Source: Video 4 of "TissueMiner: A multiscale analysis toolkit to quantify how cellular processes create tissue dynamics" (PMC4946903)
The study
The authors film the wing epithelium of living Drosophila pupae, segment and track its cells, and build software to store, map and compare cell properties and behaviours across the tissue, including vein and inter-vein regions.

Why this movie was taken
It demonstrates mapping one cell property, area, onto the whole tissue. The flies carry E-cadherin::GFP (knock-in), which outlines cells; the paper describes its wing datasets as wild type, though this caption does not repeat it. Each segmented cell is filled with a colour for its cross-sectional area: black/dark blue near 0, blue about 250, green about 500, yellow about 750, red about 1000 (units not printed; probably pixels). Greyscale areas are the microscope image without colour overlay. Single panel. The printed clock counts hours from the movie start, 0.0 to 16.9 h, about 5 min per frame; the start is probably about 15 h after puparium formation. No scale bar.

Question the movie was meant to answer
How is cell area distributed across the wing, and does this pattern change with time?

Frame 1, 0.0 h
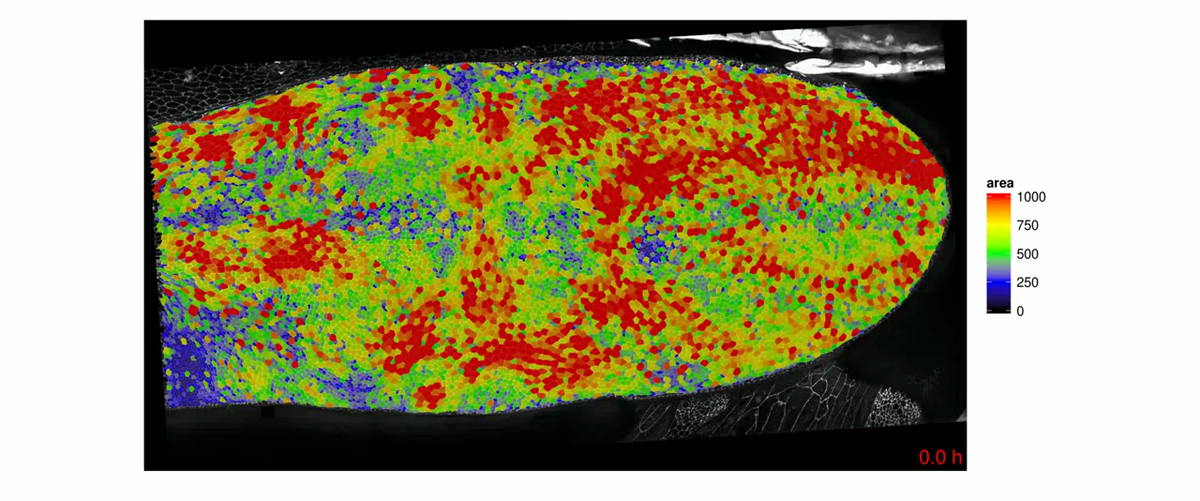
This is the pupal wing, an epithelial sheet whose cells are joined near their apical surface by E-cadherin junctions; the area mapped is therefore each cell's cross-section at that level, not its volume. The field holds two territories: veins tracked in the same wing end near its mid-length, so roughly the proximal two-fifths is prospective hinge and the rest is blade. A cell's area can change because it divides, is stretched or compressed, or shifts volume along its height. In wild-type wings of this age, other work shows that the hinge contracts and pulls on a blade tethered to the cuticle at its margin, while cells divide, exchange neighbours and are occasionally lost (PMC4574473). The movie asks how cell area is patterned as this remodelling proceeds.

At the start, the wing is broad and its cells are far from uniform. Large cells, near or above 1000, form coherent patches, notably in the distal half toward the tip and in islands of the prospective hinge. Small cells, around 250, form proximal-distal streaks, a compact cluster in the blade and a dense proximal corner. Such clustering suggests that neighbours share a developmental or mechanical state. The compact cluster lies between L3 and L4, on an E-cadherin-rich spot that probably marks the anterior crossvein; the most proximal streaks lie beyond the tracked veins, in the hinge. Isolated large, rounded cells among smaller neighbours are probably preparing to divide or in mitosis, since most wing cells are expected to have their final divisions still ahead.

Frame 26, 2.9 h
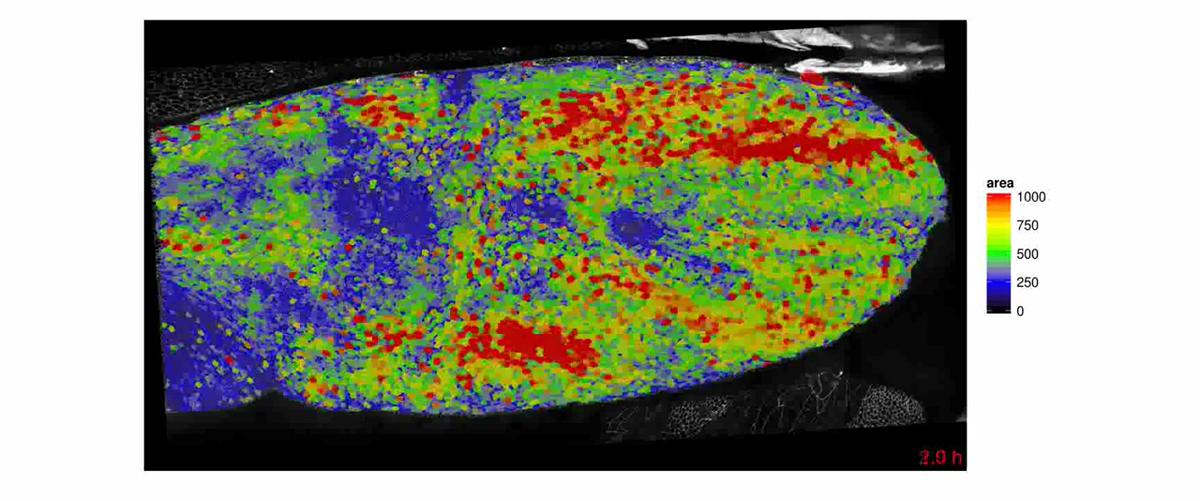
Cells across hinge and blade are dividing in a patchy wave, so average cell area falls by 2.0 h while the outline barely changes. The mapped sheet shrinks by only about 6%, yet cells near 1000 drop from about a quarter of it to a tenth. If these cells were only constricting, the sheet would have to shrink or neighbours expand to compensate. A lineage map of the same wing agrees: much of the tissue has divided once, while the anterior-distal and posterior patches that stay large are mostly undivided.

The small-cell streaks seen at the start acted as seeds. In the central prospective hinge, cells of about 500-750 give way to a mixture of small cells and isolated large ones within the first hour, probably daughters beside cells rounding for mitosis. By about 1.5 h that core is nearly uniform and near or below 250, so local divisions are largely finished. Nearly all of its divided cells have divided only once, so a second round is not the explanation; one halving accounts for most of the fall, with perhaps some apical constriction or compression.

The seeds do not share one origin. The central core lies in the hinge, beyond the tracked veins, whereas the compact blade cluster sits at the probable anterior crossvein. A shallow notch at the posterior margin beside the expanding small-cell corner is consistent with early hinge contraction.

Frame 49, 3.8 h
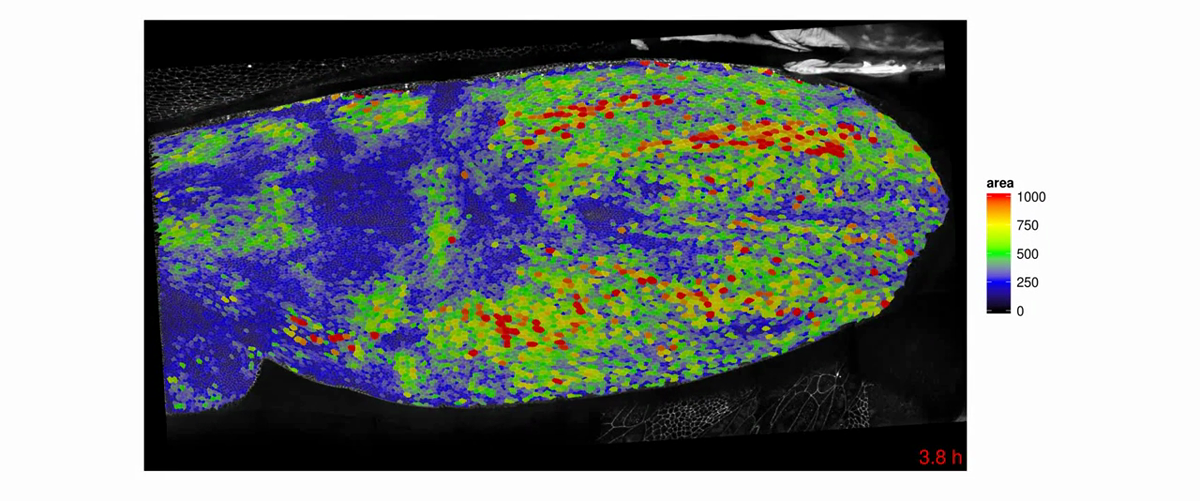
The wave of cell division is now finishing in most of the hinge and eroding the late-dividing regions of the blade. Around the small-cell hinge core, isolated large cells thin out by about 3 h, leaving quieter tissue. The posterior and anterior-distal patches of cells near 1000 break up into large cells scattered among neighbours of about 500-750, roughly what one halving predicts. The lineage map of this wing shows those patches passing from mostly undivided to mostly divided once. Vein fate does not set one common time: most L2 and proximal L4 cells have divided, while much of L3 and L5 still has not.

A transverse stripe of cells near 500 persists just proximal to the veins, at the hinge-blade border, between two small-cell domains after its large cells mostly disappear. Regional area differences therefore outlast division timing, perhaps reflecting local tension or cell fate.

Mechanics now matter more: the posterior notch deepens, both proximal margins draw inward, and elongated cells spread from the notch into much of the blade. Hinge contraction is probably narrowing the proximal tissue and starting to stretch the blade, while the distal outline holds, consistent with tethering.

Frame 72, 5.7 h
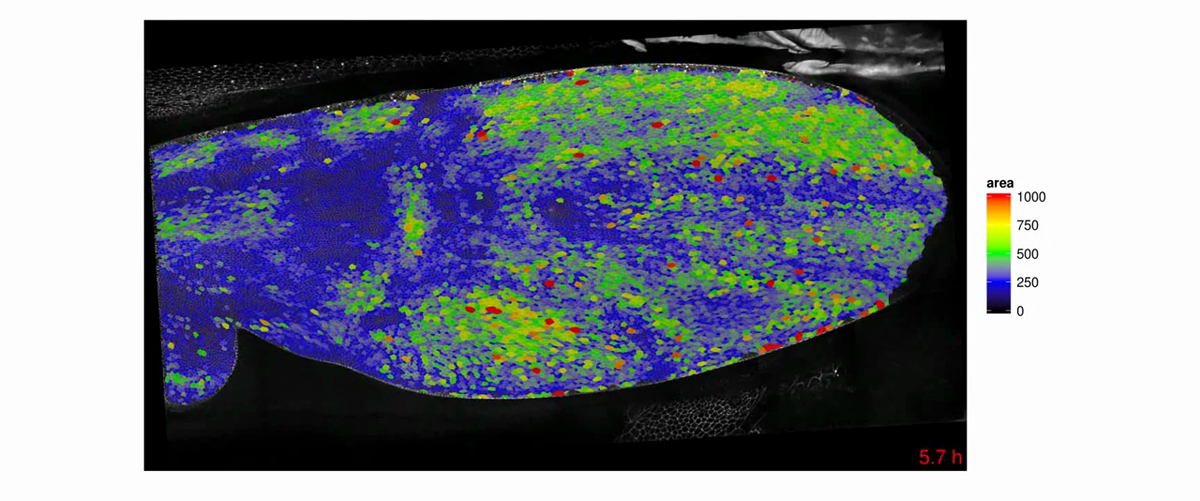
The first round of divisions is finishing in the blade, a second is beginning, and hinge traction is now clearly stretching the tissue. The anterior-distal rows near 1000 shrink to their most distal part by 4.8 h and to scattered single cells by 5.7 h, leaving neighbours near 500. A late cluster beside the posterior notch clears faster, within about an hour. The lineage map of this wing shows those rows dividing for the first time, while twice-divided cells roughly double and begin to line up beside the central veins. Some of the scattered large cells are therefore probably entering a second mitosis.

Completion does not equalise area. The central-distal blade falls toward 250, but the anterior-distal region and a posterior patch of about 500-750 stay larger. Several hinge islands also keep shrinking after most of their large cells have gone; the hinge itself shortens by about 8% in this interval, so compression or apical constriction probably contributes there.

The transverse stripe and notch both move toward the hinge while the tip barely shifts, and the blade narrows slightly. The tissue between is lengthening: L3 stretches by about a tenth between its sensory organs, and blade cells elongate further. This is expected if the hinge pulls against distal tethers.

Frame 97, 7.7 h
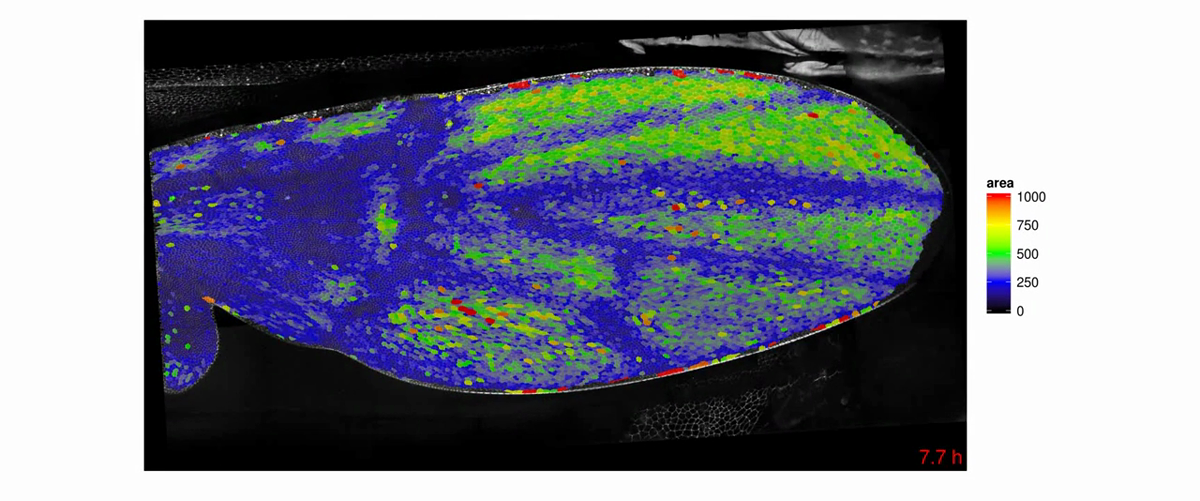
The blade is running a second, more local round of divisions while its area pattern starts to look like veins and interveins. Most scattered large cells disappear from the distal blade by about 7 h, but a row beside the central streak and the posterior patch keep theirs. The lineage map of this wing explains why: twice-divided cells now form rows flanking L3 and L4 and take over about two-fifths of the posterior patch. The anterior domain mostly stops after one division, which may be one reason its cells stay larger.

Meanwhile, small-cell streaks sharpen along the proximal-distal axis, including one that splits the anterior-distal domain by 7.0 h, while a transverse band separates two posterior domains. They match the veins tracked in this wing and the posterior crossvein. Other work describes apical constriction in the crossvein, narrowing from about 20 to 28 h after puparium formation (PMC8942417), which includes this interval.

Between the streaks, anterior-distal and central-distal cells hold or regain areas near 500. Division cannot cause a regain, and these cells become less elongated as they enlarge, so stretch along the wing is not enough; they are probably flattening or widening.

The transverse stripe shrinks and, with the notch, moves further toward the hinge while the tip stays nearly fixed, so the blade keeps lengthening. Large values flickering along the margin are probably segmentation errors.

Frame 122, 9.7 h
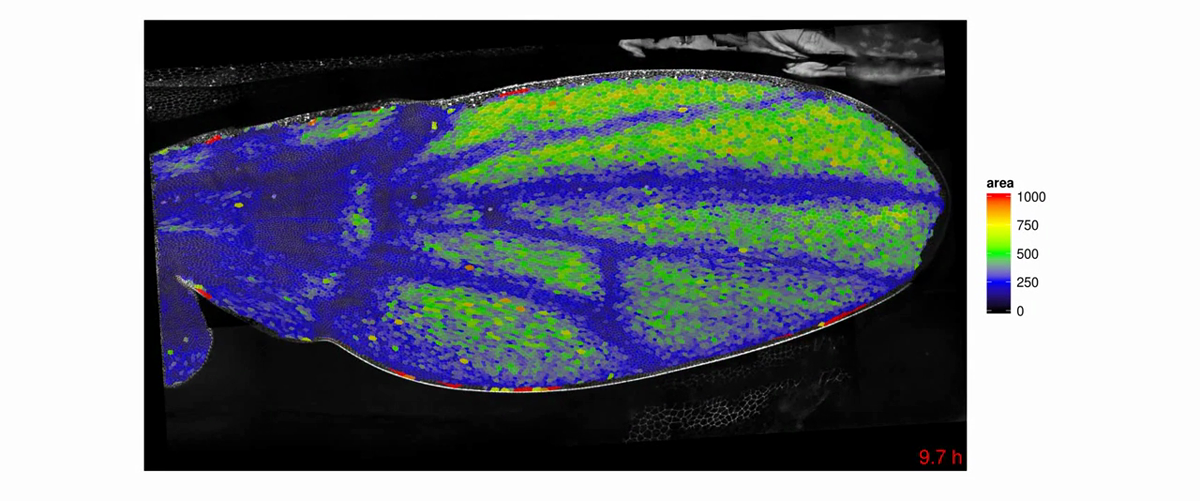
The vein-intervein pattern now dominates cell area as the second round of divisions ends. The row of large cells beside the central streak clears by about 8.3 h, while the posterior patch loses most of its large cells more gradually, leaving many near 500. In the lineage map of this wing, twice-divided tissue expands only a little more and then levels off. Three isolated, slightly larger cells keep their places in the L3 streak for the whole interval, too long for mitosis. They coincide with E-cadherin-bright spots and are probably the three campaniform sensilla known on this vein (PMC7252329).

Cells in the central intervein and proximal to the posterior crossvein regain area, some reaching 500, and the enlarged zone extends proximally much further than the crossvein drifts. New cell enlargement, not just tissue movement, is therefore needed. The blade lengthens by about 6% meanwhile, but most of these cells become rounder rather than longer, so axial stretch alone does not explain it. Alongside sharply bounded narrow streaks, this fits vein cells constricting apically while intervein cells flatten or widen, though cause and effect remain unresolved.

Most hinge cells stay below about 250 as the hinge shortens by about a tenth. The transverse stripe at its border dwindles and, like the first posterior notch, moves proximally. A second, shallow indentation forms further distally, where hinge meets blade. With the tip nearly fixed, traction outlasts most division.

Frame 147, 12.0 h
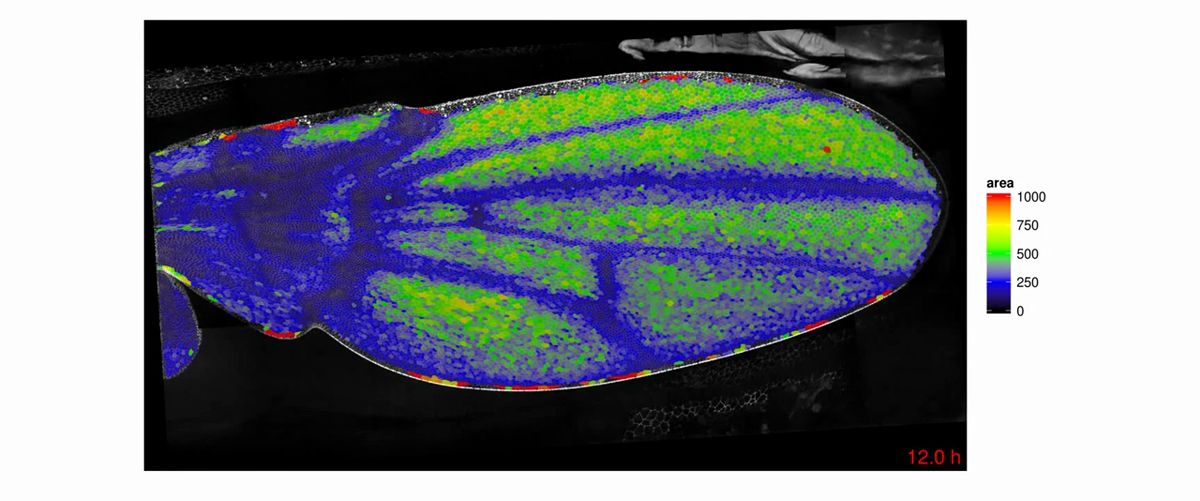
Cell area is now set mostly by local cell state and tension, with division contributing little. Isolated large cells largely disappear from the posterior patch, and twice-divided cells hardly increase in the lineage map of this wing. Yet the patch's proximal part does not shrink: those cells form a zone near 500, with many up to 750, while the domain distal to the posterior crossvein stays lower. The proximal anterior intervein gains area too. Enlargement after the last divisions points to flattening or stretch, strongest near the hinge.

The stripe at the hinge-blade border moves furthest toward the hinge, the crossvein less, and the tip hardly at all. Lengthening is therefore graded: about a tenth in the proximal blade, about 5% further out along L3 and almost none near the tip. In the proximal blade this is comparable with the gain in cell area, so traction may contribute. But cells there become less elongated as they enlarge, so they are probably also exchanging neighbours and widening.

The second posterior notch, between hinge lobe and blade, deepens, and most hinge cells stay below about 250. Two isolated cells, one in the hinge and one at the blade base, persist throughout and drift with their neighbours. The hinge one lies on an E-cadherin-bright spot, strengthening the sensory-organ interpretation over mitosis; its abrupt swings in area are probably segmentation noise.

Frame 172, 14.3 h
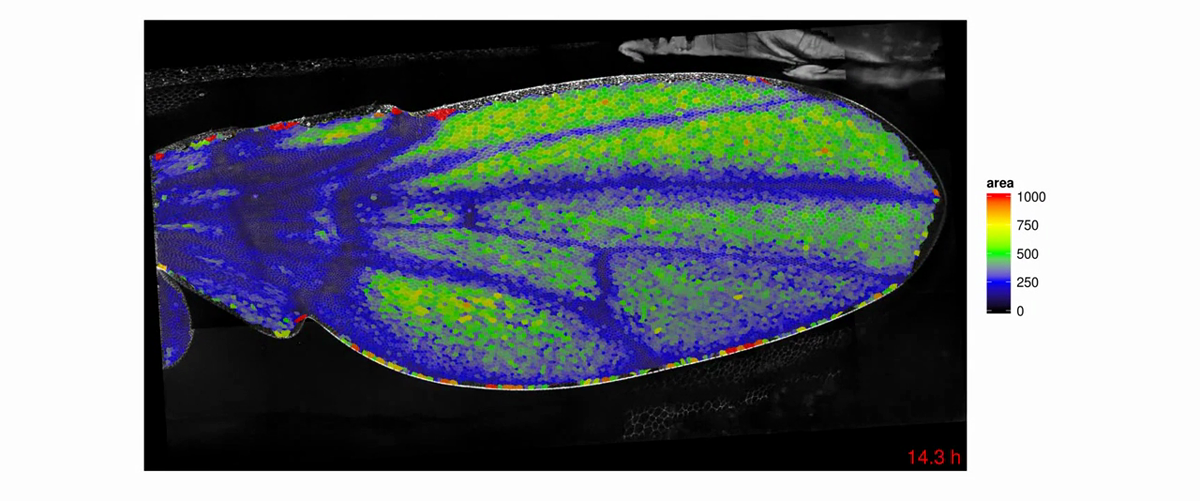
The hinge is still drawing in tissue, but the blade's area pattern is now nearly fixed, with only opposite small drifts along its length. The transverse stripe at the hinge-blade border and the presumed sensory cell at the blade base move clearly proximally, while the posterior crossvein shifts only a little. The most proximal blade lengthens by about another tenth, but L3 between its sensory organs no longer lengthens, so traction now acts almost only just distal to the hinge. The second posterior notch deepens until about 13.7 h, then changes little.

Proximal parts of the anterior and posterior interveins gain a little more area, with about half of each near or above 500, and their cells become less elongated. The distal part of the posterior patch, the domain distal to the crossvein and the anterior-distal cells instead become slightly smaller. Because no wave of large cells precedes this, division is unlikely; distal cells may be narrowing and growing taller, or stretch may be easing there first. The ragged distal edge is probably partly a segmentation limit, so retraction from the tip is uncertain.

One very large anterior-distal cell persists in place, too long for an ordinary mitosis. It had swelled within about 15 minutes near 9.5 h, which fits a segmentation merge or absorbed neighbour better than gradual growth, and it becomes somewhat smaller by 14.3 h.

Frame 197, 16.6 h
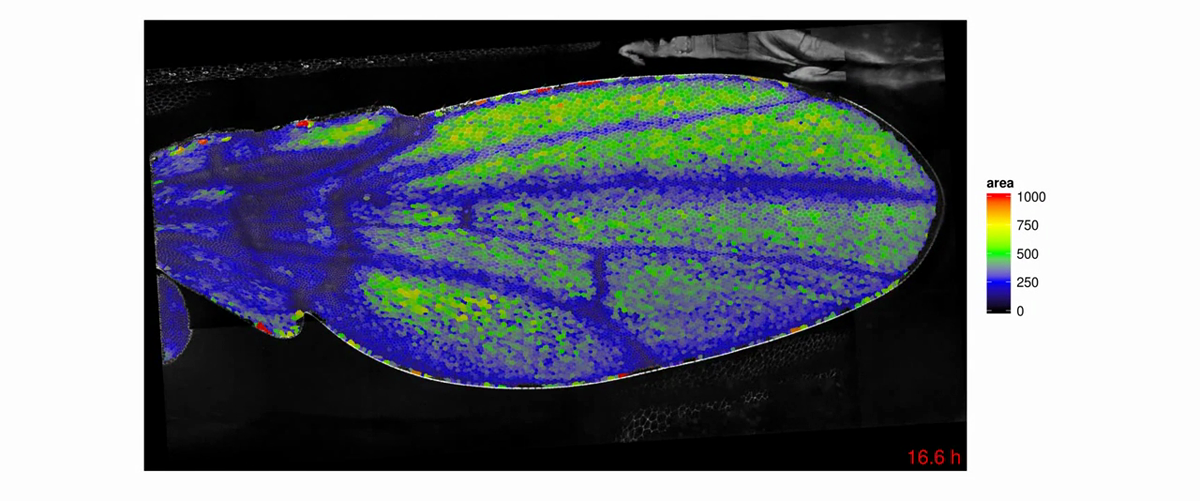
The wing is settling into a stable vein-intervein layout while its intervein cells become modestly smaller almost everywhere. Longitudinal veins and the posterior crossvein stay near or below about 250, and anterior intervein cells remain the largest. No new patch of enlarged cells appears, so division is no longer shaping the map.

The decline is broad. In the posterior patch proximal to the crossvein, fewer cells reach 750 and smaller cells fill more of its distal part. In the anterior-distal domain, the share near or above 500 falls from about three-fifths to two-fifths. The proximal anterior and central interveins lose less. With the outline almost fixed, some cells may be narrowing and growing taller, or packing differently as tension eases; area alone cannot say where the surface goes.

The stripe and the presumed sensory cell at the blade base move little, and the hinge shortens by only about 2%, so traction-driven flow is nearly spent. Yet the hinge lobe beside the second posterior notch, probably the alula, becomes rounder and more sharply set off, so local shaping has not stopped. A curved belt of very small, E-cadherin-rich cells still marks the hinge-blade border, perhaps reflecting apical constriction or compression. Added cells along the anterior margin probably reflect better segmentation, not growth.

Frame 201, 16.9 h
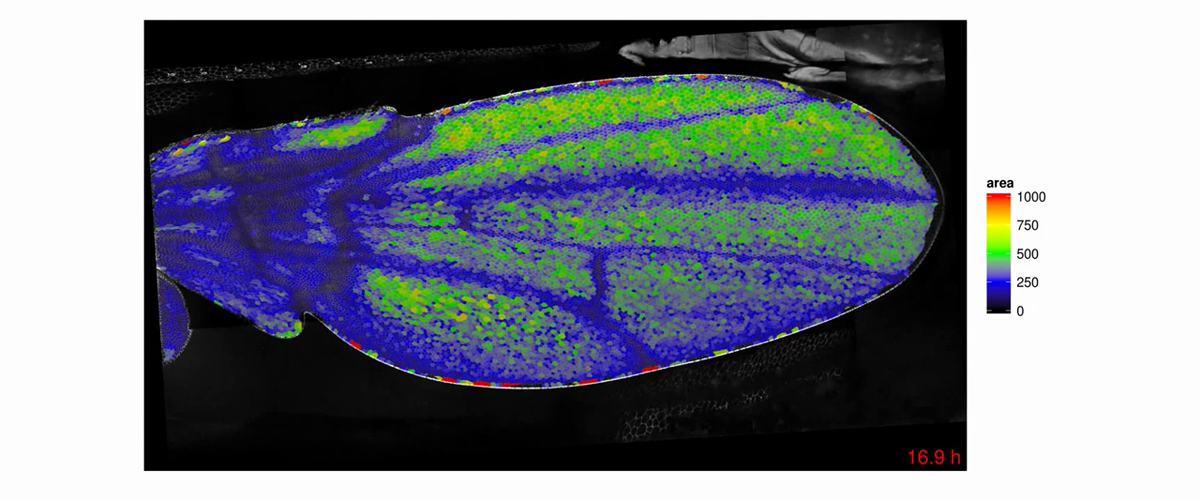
The wing blade shows no clear reorganisation over these last 20 minutes or so. Longitudinal veins and the crossvein keep their narrow apical areas, anterior intervein cells remain near 500 or above, and posterior cells keep their proximal-to-distal decline. The hinge, notch and tip hold their positions, so any remaining traction-driven flow is too slow to detect over this interval. A very large anterior-distal cell, probably the one noted earlier, stays in place without visibly dividing. Large values along the margin come and go between frames, so they are probably segmentation errors rather than swelling.

Across the movie, then, cell area is strongly patterned and the pattern changes its basis: early patches probably reflected when cells divided, whereas the final map follows presumed vein and intervein territories, with a proximal-distal component. Differences that outlast division probably reflect fate-dependent apical constriction, intervein flattening and regional tension, which area alone cannot separate.

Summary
The field shows the pupal wing's hinge (roughly the proximal two-fifths at the start) and blade. Its cells are joined by E-cadherin junctions, so apical areas reflect division, cell shape and mechanical tension. At 0.0 h, many cells near 1000 form patches among small-cell streaks. Area then falls with little shrinkage of the sheet. A lineage map of the same wing shows why: cells divide in a patchy, asynchronous wave. By 3.8 h low areas dominate the hinge, while large cells persist in distal and posterior blade patches that divide later. A second round, mainly beside L3 and L4 and in posterior interveins, runs from about 4 to 9 h.

From 5.7 to 9.7 h, low-area bands sharpen along the tracked veins and posterior crossvein, and intervein cells enlarge again. Meanwhile the hinge shortens to about half its 2.0 h length, mostly between 3.8 and 12 h, against a nearly fixed tip. The distance from hinge-blade border to tip grows by roughly a fifth from 3.8 to 14.3 h, consistent with hinge contraction against distal tethers. Lengthening stops first in the distal blade. After about 14 h the layout is stable, though intervein cells become modestly smaller.

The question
Cell area is strongly patterned, and the pattern changes in both level and layout. At 0.0 h, large cells form irregular patches; at 3.8 h, a low-area hinge contrasts with a larger-celled blade. By 9.7 h, veins lie near or below 250, anterior intervein cells are near 500 or above, and other interveins are somewhat lower. At 14.3 and 16.9 h this layout persists: anterior intervein cells stay largest, and posterior cells proximal to the crossvein grade from large to small distally.

The movie answers the distribution question clearly. It answers the causes only partly: companion maps of the same wing confirm division, but area cannot separate constriction, stretch and flattening. The scale saturates near 1000 and its units are uncertain.

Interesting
1. Intervein cells regain area around 6-12 h as neighbouring vein bands sharpen, yet most become less elongated during the gain. Axial stretch alone is therefore unlikely; cells may flatten autonomously, or widen by exchanging neighbours under traction or pull from constricting veins. I am confident of the gain, unsure of the cause. Laser cuts along vein borders, cell-height imaging and vein-loss mutants could separate these.

2. The posterior margin forms two indentations. The first, visible before 2.0 h, travels hingeward; a second, between a hinge lobe (probably the alula) and the blade, appears around 8 h and deepens until about 14 h. The margin's Dumpy tethers are reported to be missing in the posterior-proximal region (PMC4574473), so untethered tissue may fold in as the hinge contracts. I am confident there are two, and only guessing at the cause. Imaging Dumpy and severing or adding local attachments would test this.

3. Isolated larger cells persist for hours inside low-area tissue, too long for mitosis. Three on L3 and one in the hinge coincide with E-cadherin-bright spots. They are probably campaniform sensilla, which other work places on L3, the anterior crossvein and the wing base (PMC7252329). I am fairly confident on L3, less so in the hinge. Sensory-lineage and neuronal markers, tracked in the same wing, would test this.

